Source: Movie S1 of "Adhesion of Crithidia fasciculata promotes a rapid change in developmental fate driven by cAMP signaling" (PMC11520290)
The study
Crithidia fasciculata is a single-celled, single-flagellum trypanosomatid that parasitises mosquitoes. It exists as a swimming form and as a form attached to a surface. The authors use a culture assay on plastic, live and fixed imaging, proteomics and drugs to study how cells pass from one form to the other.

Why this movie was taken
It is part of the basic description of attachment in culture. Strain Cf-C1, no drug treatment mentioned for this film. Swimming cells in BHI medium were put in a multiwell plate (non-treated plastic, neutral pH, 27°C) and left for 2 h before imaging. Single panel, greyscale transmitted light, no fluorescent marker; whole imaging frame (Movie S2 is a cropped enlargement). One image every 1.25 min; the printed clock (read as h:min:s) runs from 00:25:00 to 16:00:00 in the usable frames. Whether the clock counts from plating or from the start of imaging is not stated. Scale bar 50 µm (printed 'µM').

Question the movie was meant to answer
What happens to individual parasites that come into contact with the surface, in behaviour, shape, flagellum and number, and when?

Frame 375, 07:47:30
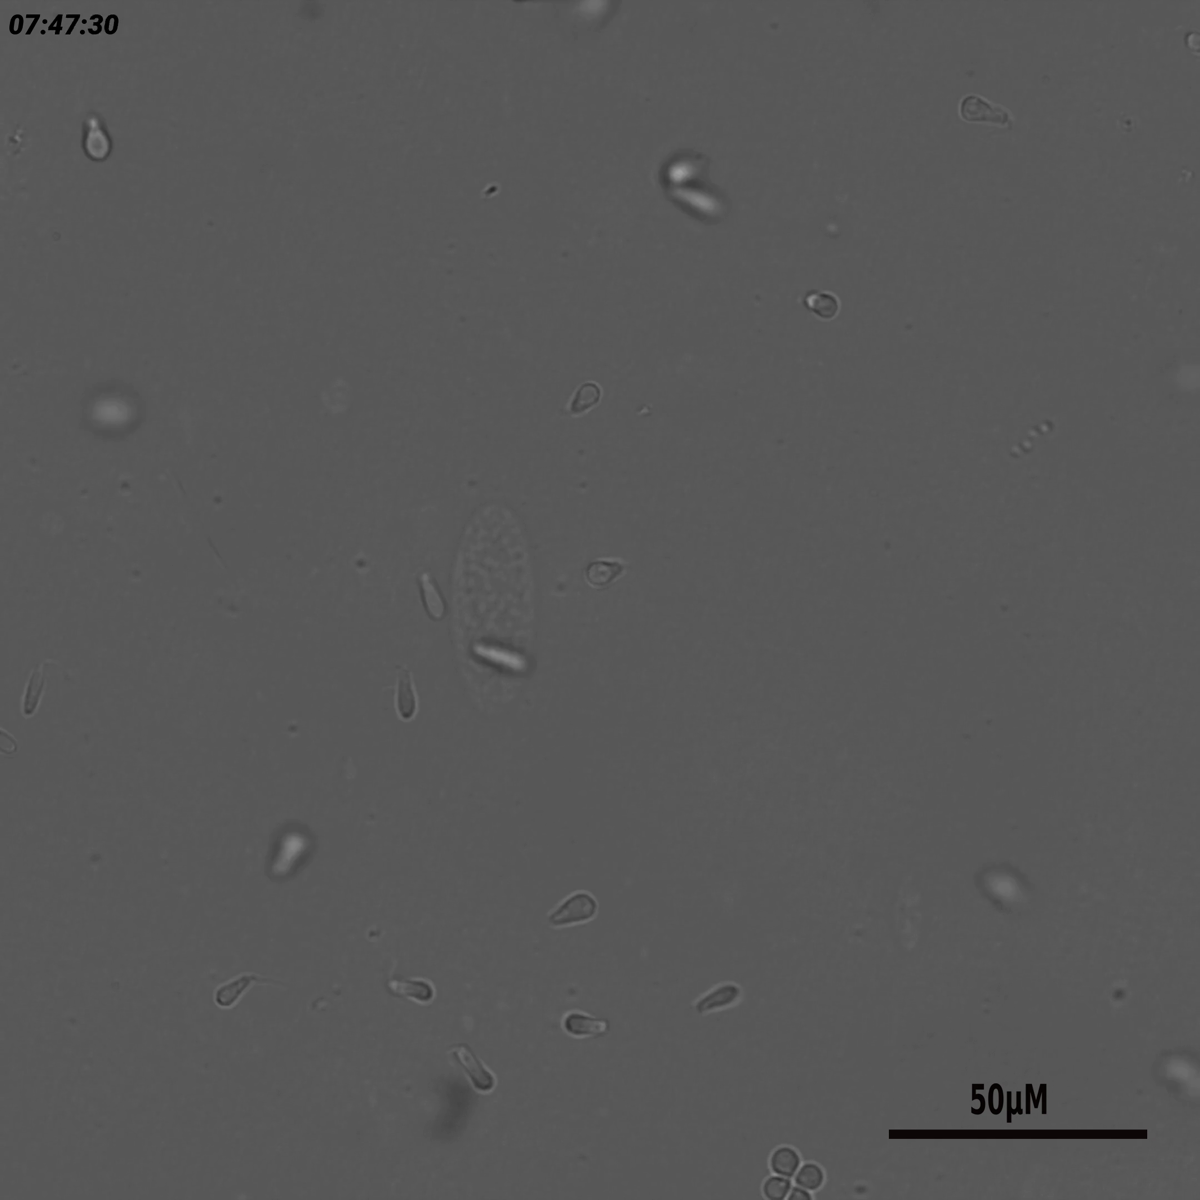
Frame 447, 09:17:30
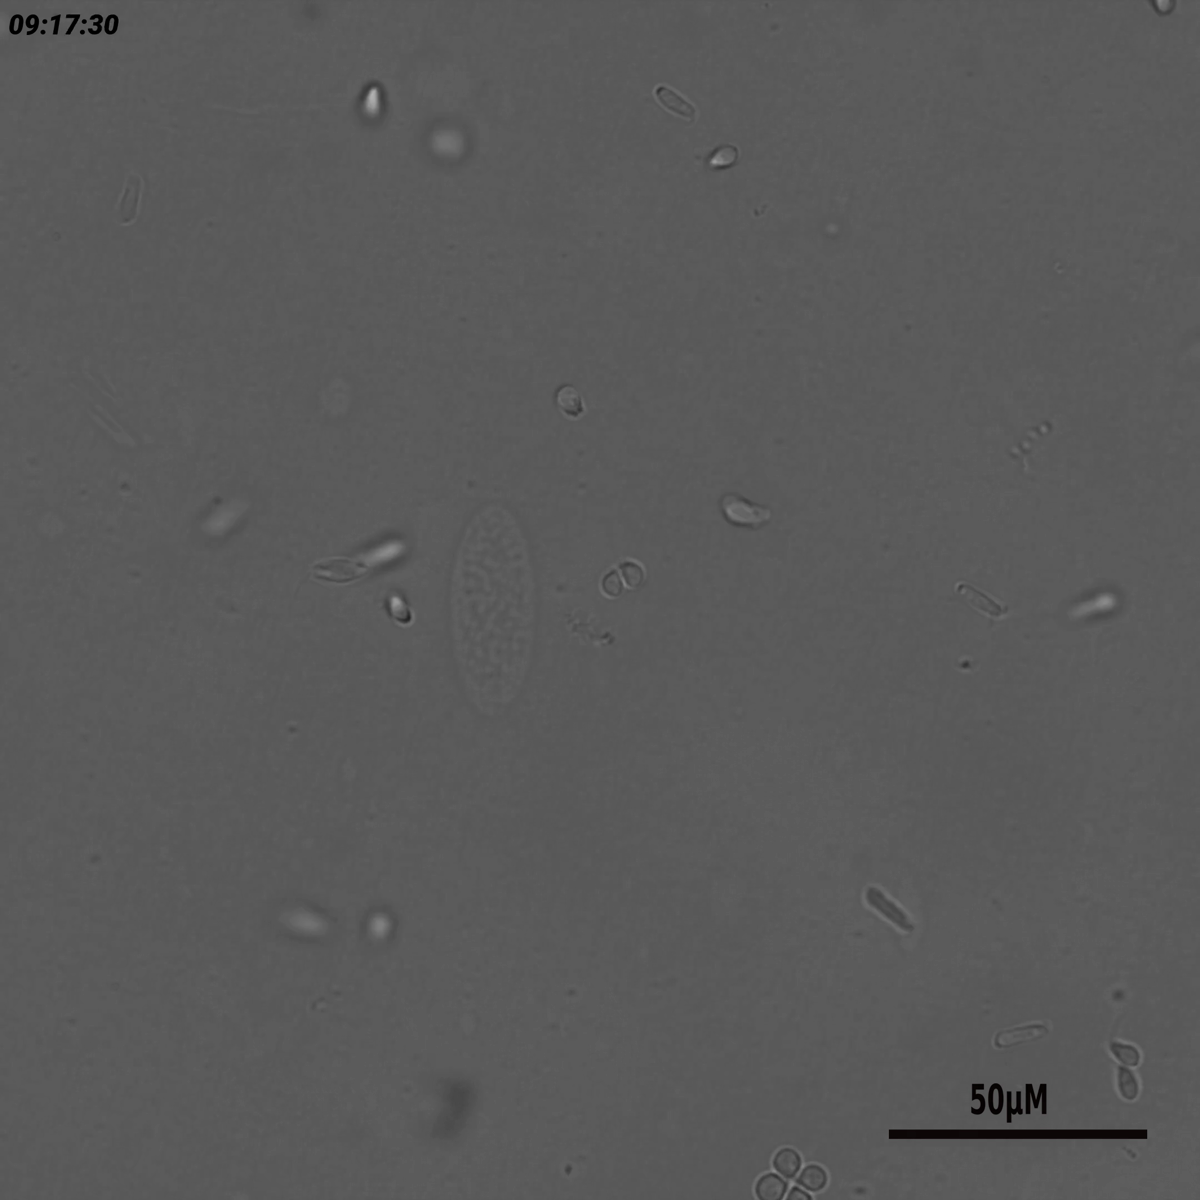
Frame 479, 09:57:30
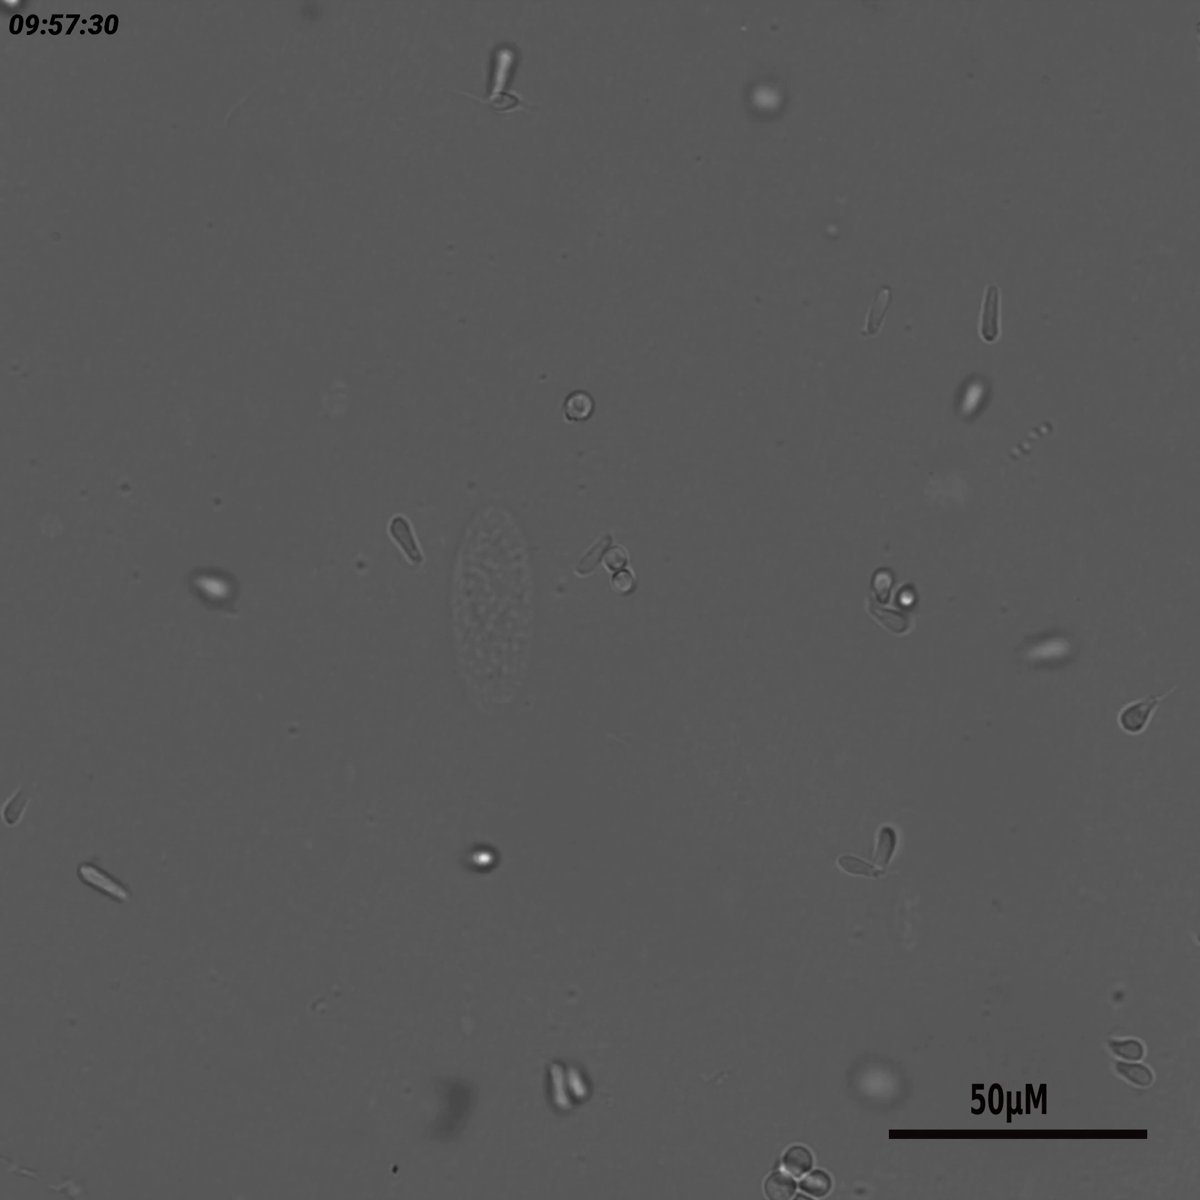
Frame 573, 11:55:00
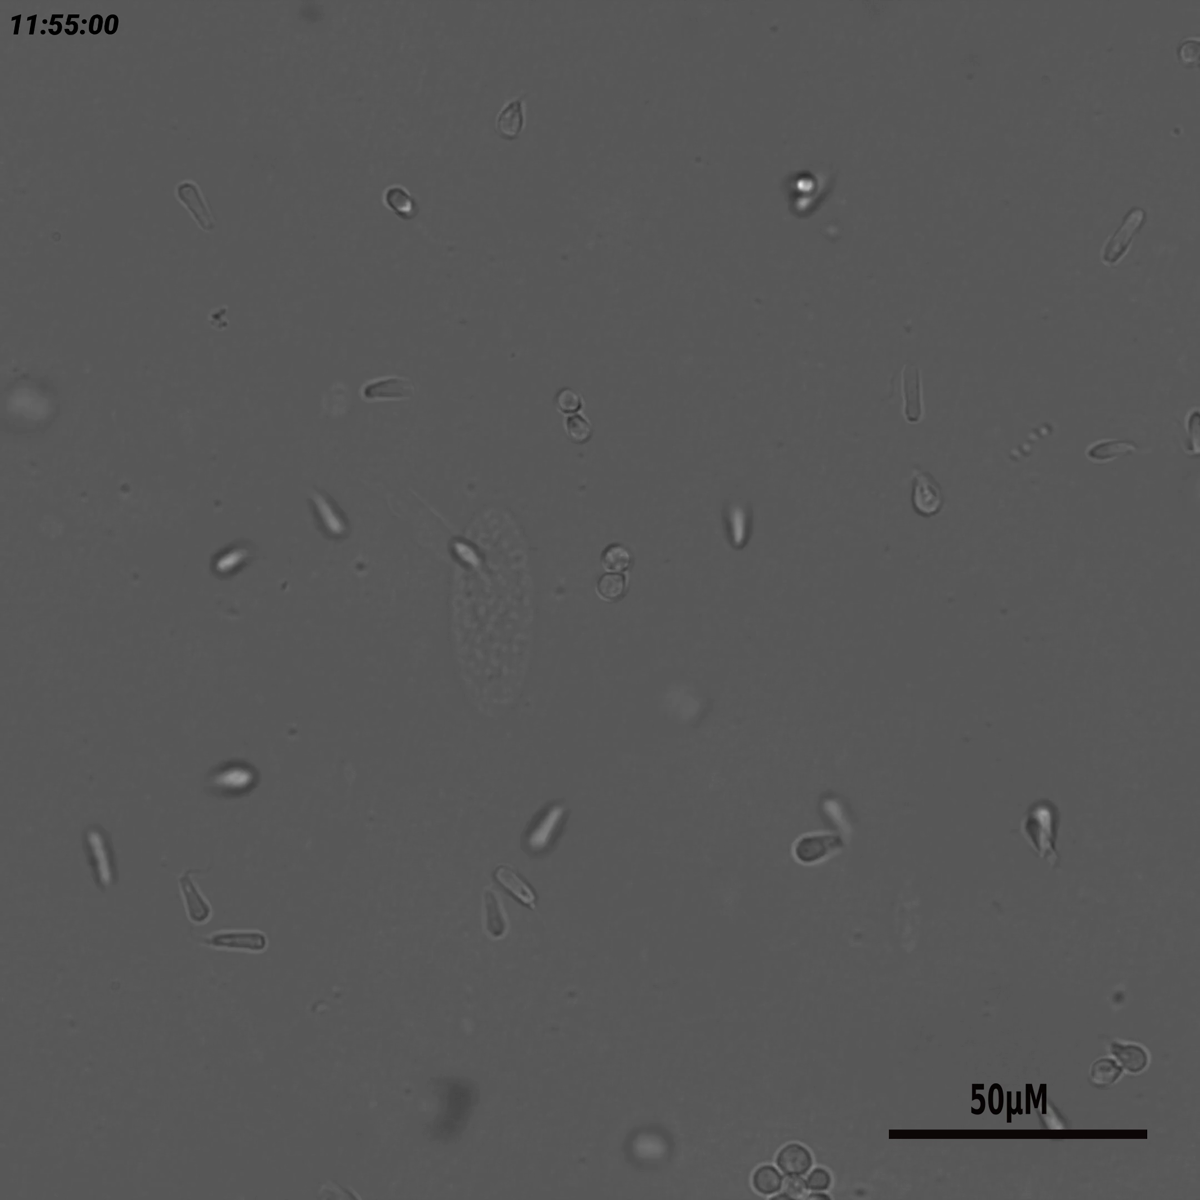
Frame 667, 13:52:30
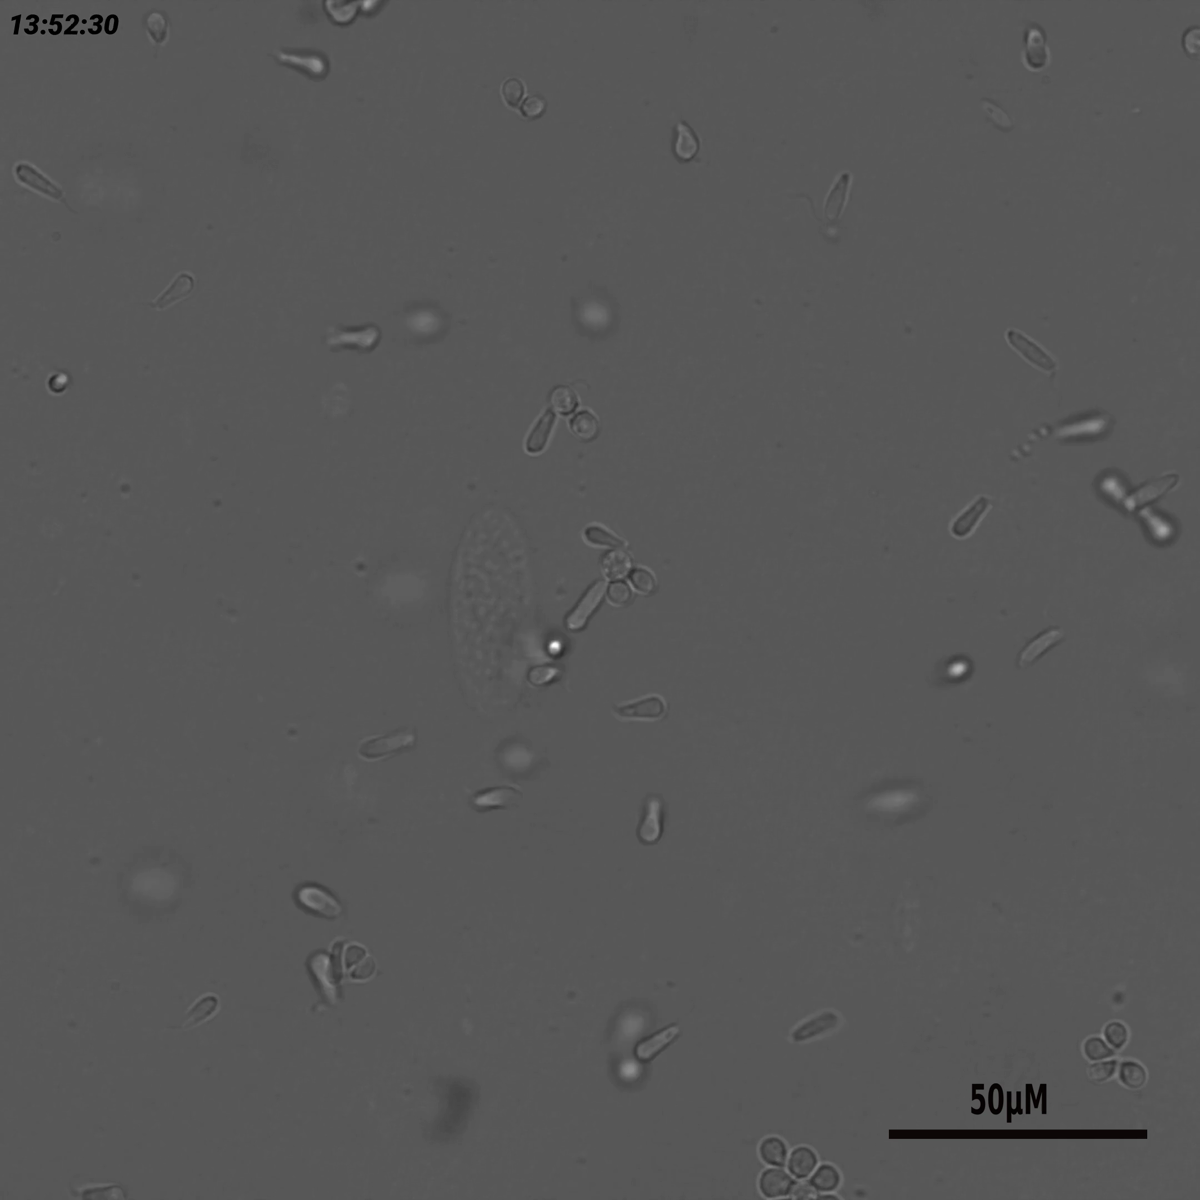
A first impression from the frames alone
Many lasting settlers arrive as cells that are already dividing. Of ten arrivals followed to lasting residence, five clearly and one probably came as two-lobed or seamed bodies, or as a pair of short sisters (05:40, 08:37, about 09:30, 12:25, 13:40, 15:02). Cleavage takes only about 15-25 min of a cycle of hours, so dividing cells should be a small fraction of swimmers arriving at random. The inference is that commitment to the surface is tied to cytokinesis or the moment just after it, for example when a short new flagellum is available. Alternatively, dividing cells swim poorly and stay in contact longer.

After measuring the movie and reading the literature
In one film, most settlers land while dividing
In this one film, six of the eight parasites whose landing could be read clearly touched down while splitting in two, although only about one swimmer in twenty was splitting, and in five of those six pairs one sister then left.

What this film cannot test comes first: there is no second field, no cell-cycle marker and no swim-speed measurement. The authors' own population counts also fit poorly with the finding being general.

Within the film the observation holds. Thousands of Crithidia sightings pass over this plastic, but few cells stay. I located the lasting settlements from running medians and looked at each landing. Eight can be read clearly. In six, the arriving body is in late division: a round cell crossed by a seam, or two lobes joined together. The sisters part, and in five of six one leaves; in the lower-right pair both stay. Two further landings are unclear, and one of the six (top) is partly hidden on arrival. Among swimmers only about 3-6% look divided in two samples. Doubling that figure and counting both unclear landings as single still leaves an excess (Fisher 3e-4, descriptive, unblinded).

The other two clear settlers were small, 43.5 px against a swimmer median of 56.6, about the size of newly separated daughters. This hints at recent birth, but cells shorten as they attach, and one of the two had a companion for two frames.

The cause is untested. Cells may be most able to adhere around cytokinesis, or dividing cells may swim badly and touch the surface longer. Slower swimming with two free flagella is known in Vickermania, and at least two dividing bodies here lingered about five minutes and left. On the other hand, round or wide bodies as a class were no more likely to remain at 2.5 minutes than elongated ones (6.0% v 6.8%, near chance). I weigh the two about equally.

The strongest evidence against a general rule is Fig 2. After two hours of plating and a wash on non-treated plastic, under one doublet is plotted among about 35 attached cells; on treated plastic about 7 of 260. Landings like those in this film should leave roughly 6-19% still paired. Washing could remove the loosely held sister, and density and timing differ, but the mismatch stands.

The paper already says that parasites sometimes attach in pairs and that one typically leaves, cites an earlier report I could not read, and calls the central landing a dividing pair in the Video S2 legend. What is left as new is a count: six of eight clear landings in one film, far above the swimmers. It needs other fields and a new-flagellum marker.

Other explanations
1) Dividing cells swim poorly and make longer contact, about 0.35. For: Vickermania cells with two separate flagella are slower (PMC7712620); dividing bodies lingered about 5 min at (43,449) 637-641 and (325,313) 697-701. Against: round/wide bodies stay no more than elongated ones at 2.5 min (6.0% v 6.8%); contacts shorter than 2.5 min are invisible, and the class is impure.
2) Peculiarity of this field, late culture time or small number, so that the majority does not hold generally, about 0.2. For: Fig 2B-C; all landings are in one field. Against: six events spread over 9 h.
3) Two flagellar bases double the chance of adhesion, about 0.05; a doubling is too small for the excess.
4) Landing triggers division, under 0.05: seams are visible in the first one to three frames; LL was seamed before it held its site.
5) Chance pairs or scoring bias, under 0.05 for the excess: one body with a septum splits in place at D, TL, LL and Below; E is less certain; excess survives doubled swimmer fraction.

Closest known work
Nearest: PMC11520290 (source, opened): same event, called occasional, one pair timed. New here: the count (6 of 8 in this film), the comparison with swimmers (~5%), one sister leaving in 5 of 6, and the newborn size of the other two. Its reference 28 was not identified or read and may say more.
PMC6687205 (opened, passages): C. fasciculata rosettes arise from 'a single cell or pair of adherent cells'; pair origin not quantified in what I read.
PMC10195081 (opened, passages): Leishmania; 10 adhering cells followed, some attached cells dividing; no landing in division noted in what I read.
PMC11322530 (opened, passages): ~1% of attached haptomonads dividing.
PMC10734937 (review, opened, passages): division of attached cells; T. brucei asymmetric division before attachment.
PMC7712620 (opened, passages): slower swimming with two separate flagella.
PMC5957336 (opened, abstract passages): T. congolense attaches and remodels, then divides asymmetrically.
PMC6879719 (opened by word search only): no attachment passage.

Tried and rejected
Brief visitors as comparator: 57 linked runs of 3 or more frames were mostly successive different swimmers, debris, or missed parts of settlement sites, so the reader's refutation test has too few true visitors; at least two were dividing bodies that left.
Lingering as the cause: no excess for round/wide bodies at 2.5 min, not decisive.
Mask width as a division score: rejected, defocused cells are wide too.
Flagellum length to tell which sister stays: too faint, both sisters show one.
Newborn size as proof for C and UL: rejected as proof; UL was first measured with another cell beside it and medians cover 20 min or so after landing, when shortening may have begun.
General claim that most settlers land dividing: rejected beyond this film because of Fig 2B-C.

